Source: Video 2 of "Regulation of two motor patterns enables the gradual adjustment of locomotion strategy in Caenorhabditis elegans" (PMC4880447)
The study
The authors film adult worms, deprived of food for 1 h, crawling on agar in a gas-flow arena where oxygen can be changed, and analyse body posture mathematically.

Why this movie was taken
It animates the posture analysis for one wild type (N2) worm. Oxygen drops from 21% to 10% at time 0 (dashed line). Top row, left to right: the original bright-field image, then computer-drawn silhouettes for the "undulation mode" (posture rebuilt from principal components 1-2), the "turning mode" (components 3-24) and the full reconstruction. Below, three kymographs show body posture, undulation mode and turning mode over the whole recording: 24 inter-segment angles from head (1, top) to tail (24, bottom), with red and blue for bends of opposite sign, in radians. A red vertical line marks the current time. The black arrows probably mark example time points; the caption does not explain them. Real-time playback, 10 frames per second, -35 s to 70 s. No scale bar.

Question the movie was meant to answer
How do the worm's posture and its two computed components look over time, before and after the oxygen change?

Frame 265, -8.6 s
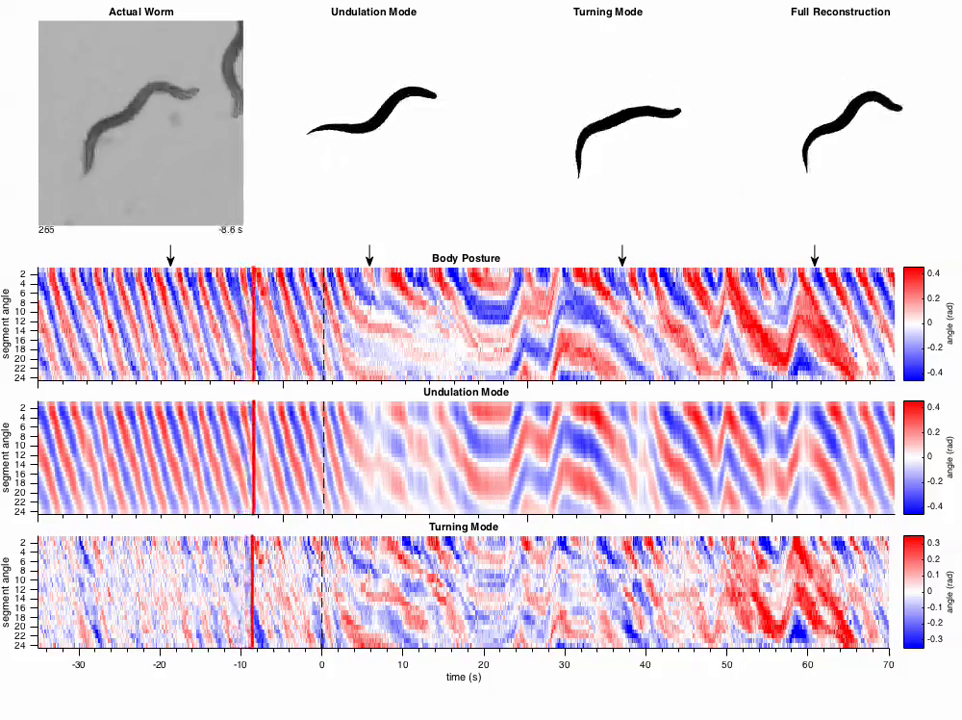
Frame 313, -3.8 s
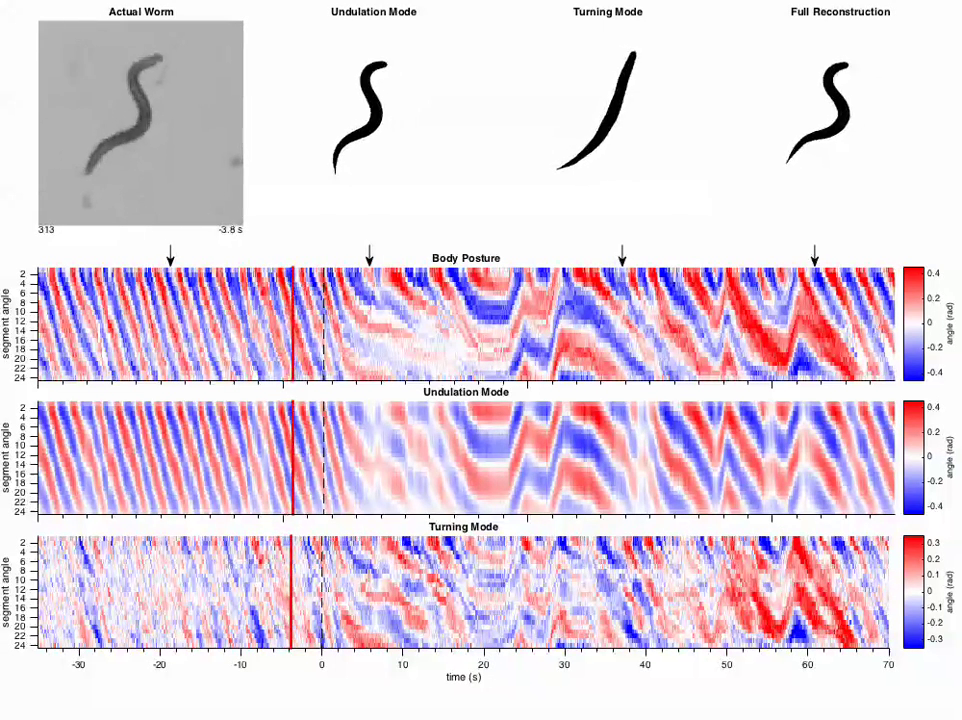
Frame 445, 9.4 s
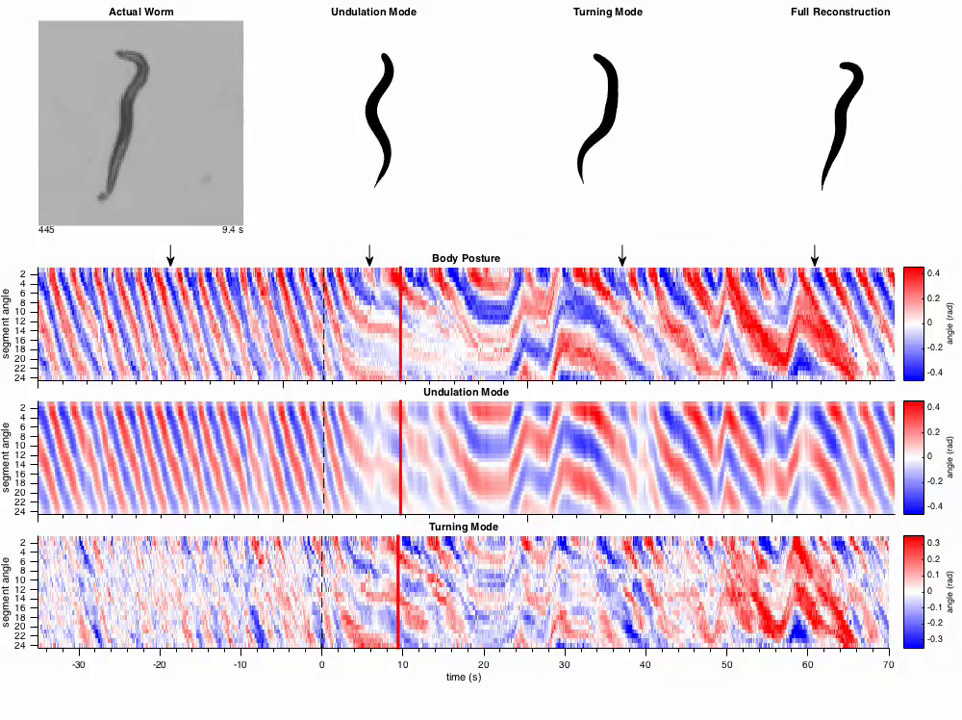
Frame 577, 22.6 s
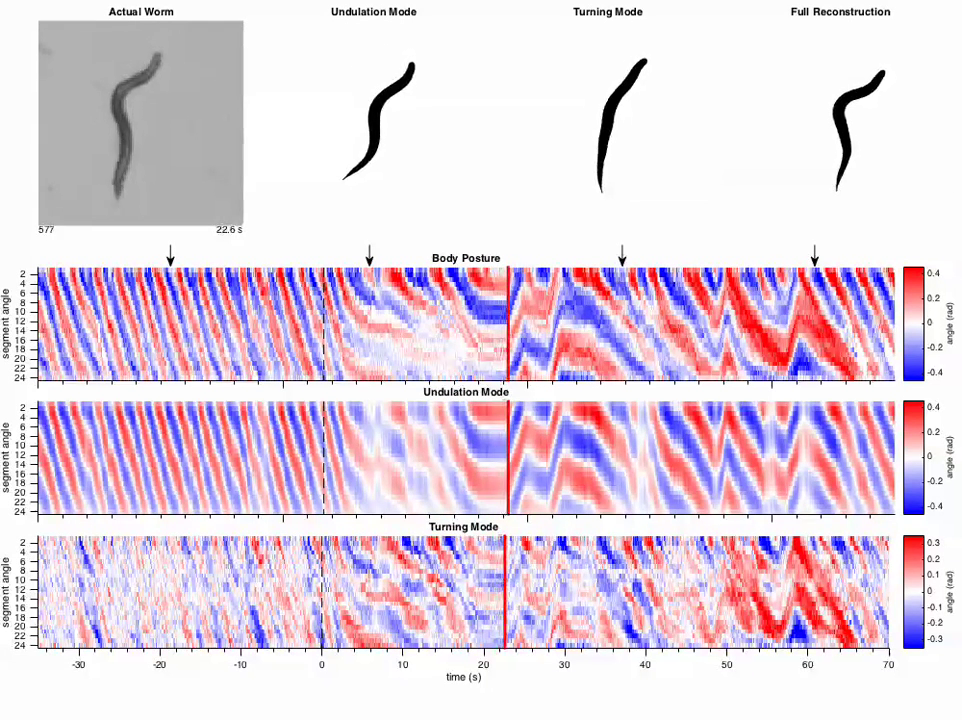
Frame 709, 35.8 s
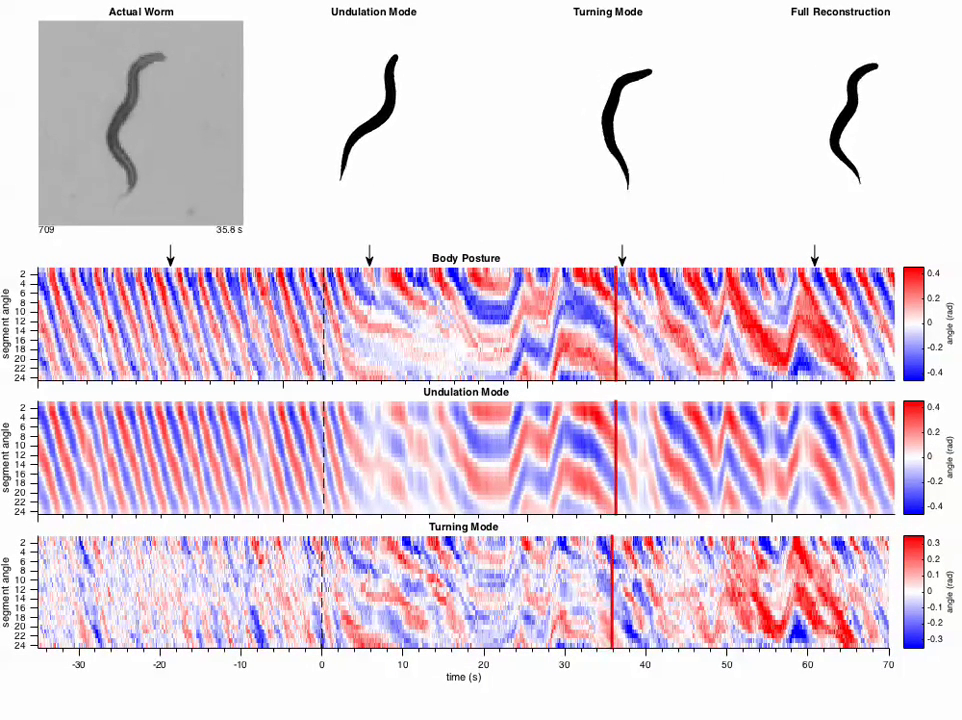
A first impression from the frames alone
Head oscillates at full width but about half rate while the rear body stays nearly flat. Seen: bends alternate at the head and mostly fade near midbody, while the animal barely advances and the undulation signal is weak. Inference: the oxygen response has two parts, a slower head rhythm and a failed relay to the body. Reduced head drive alone would be expected to narrow the swings, which stay wide. The fade near midbody suggests a gain boundary for bend relay, where coupling falls below what is needed to recruit the next segment. The behaviour would let the worm sample its surroundings without leaving.

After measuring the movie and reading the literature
Worm's head keeps swinging while rear goes flat
After oxygen drops, this one worm nearly stops, its rear goes straight and, after three seconds of small head movements, its head makes wide swings at roughly half the earlier rate; none of nine other worms did this as strongly, and more frequent head-only bends after the same oxygen drop were already reported in 2020.

Limits first. The full-strength pattern is in one worm, for about five half-cycles. The same test finds it in 0 of 9 worms of Video 1 and a weaker form in 2 of 9. No constant-oxygen control and no recording of neurons or of relay gain is available.

At 21% oxygen, bends run from head to tail about every 2.5 s. From about 3 s after the drop the worm almost stops. Its rear straightens: RMS angle falls from 0.144 to 0.04-0.06 rad throughout 5-16 s. The head comes in two phases. At 5-8 s it makes small movements at the old pace (range 0.35 against 0.82 rad); from about 8 to 16 s it swings fully (0.84-0.87 rad) with half-cycles of 2-3 s instead of about 1.2 s. So the first reader is right about the rear, and about the head from 8 s on. My own midlines of the bright-field worm repeat the result.

The wave still starts down the neck: lag grows roughly with the longer cycle, and correlation with the head fades between segments 6 and 10. Amplitude declines gradually, which gives no support to a sharp gain boundary. The worm advances about 0.14 length per head cycle; the anterior bend travels four times faster, so path following alone does not explain the loss. Cause remains untested.

A dark particle that passes down the body resembles a freshly laid egg, and egg release slows worms. It is already near the neck at -1 s, so it is something the worm crawled over. The rear stays flat after the worm clears it.

In Video 1, head rate falls in 8 of 9 worms with one tie, but several keep a bent, slow-moving rear. Flattening is therefore not the general form of the pause.

The paper plots this episode: Fig 1G shows this worm's head and mid-body angles and speed, and Fig 1D labels it a pause. Its correlation figure pools forward movement and does not isolate pauses. The nearest paper opened, Kaplan et al. 2020 from the same laboratory, reports that after this oxygen step propagated bends slow and head-casts, which stop before mid-body, become more frequent; inhibiting ventral-cord cholinergic neurons does the same. What is left as new is narrow: here the swings are slower than the baseline rhythm, while their head-casts are typically fast. Best reading: a pause of a known kind. Plotting propagation distance against half-cycle duration over many pauses, at constant 21% and after the step, would show whether slow non-propagating bends are a separate class.

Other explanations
1) Failed relay with a sharp gain boundary (first reader). The needed test, neural or muscle recording of segment-to-segment gain, cannot be run on these movies. For: head correlation falls between segments 6 and 10. Against: SD declines gradually, about 0.28 at segment 3, 0.19 at 5-7, 0.10 at 10, 0.04 at 16-17. About 0.15.
2) Kinematic filtering: at 0.14 length advanced per 5 s head cycle, path-following bends would be too short for the body to hold. Against as sole cause: the anterior bend travels at about 2.7 segments/s, 0.11 length/s, four times faster than the advance. Cause and effect of the slow advance cannot be separated. About 0.15 alone; may contribute.
3) Egg laying slows worms, and a dark particle slides to the tail at 3-10 s. Rejected: it is already near the neck at -1 s.
4) Contact with that particle holds or disturbs the worm. Clear of it by about 10-11 s, yet the rear stays flat to 16 s. Under 0.05.
5) Spontaneous pause, not oxygen. Onset at 3-5 s fits the population speed drop (Fig 1A), but animals also pause at 21% (Fig 8 supplement 1H). In Video 1 slow bouts at 21% did not show the flat rear, but they are few and several contain reversals. Not excluded for one worm; a constant-oxygen control is not available.

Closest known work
PMC7014571 (Kaplan et al. 2020, same laboratory; opened, passages). Same: head-casts are head bends ending anterior to mid-body; O2 downshift slows propagated-bend cycles and increases head casting (its Fig 8I-K); inhibiting ventral-cord cholinergic neurons does likewise. Left as new: only that the swings here are slower than the baseline rhythm and the rear goes straight, in 1 worm. I did not see its figures. PMC5780042 (Fouad et al. 2018; opened, passages): head and body can oscillate at separate rates when neck coupling is disrupted; there the tail is faster. PMC8626090 (Ramachandran et al. 2021; opened, passages): NLP-12 adjusts head and body bending through separate receptors in local search. PMC5142809 (Collins et al. 2016; opened, passages): slowing at egg release, excluded here. PMC6736843 (RIS stop neuron; abstract only): stop with posture maintained, unlike this flattening.

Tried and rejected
Egg laying. First colour decoding matched white to the bar's border, replaced in a check. First Video 1 head/tail orientation flipped across tracking gaps, corrected in a check. Display artefact, excluded by independent midlines. 'Full width throughout 5-16 s', withdrawn after splitting the window. Searches for slow head-only movement in pauses or sleep gave no closer match by title or abstract.

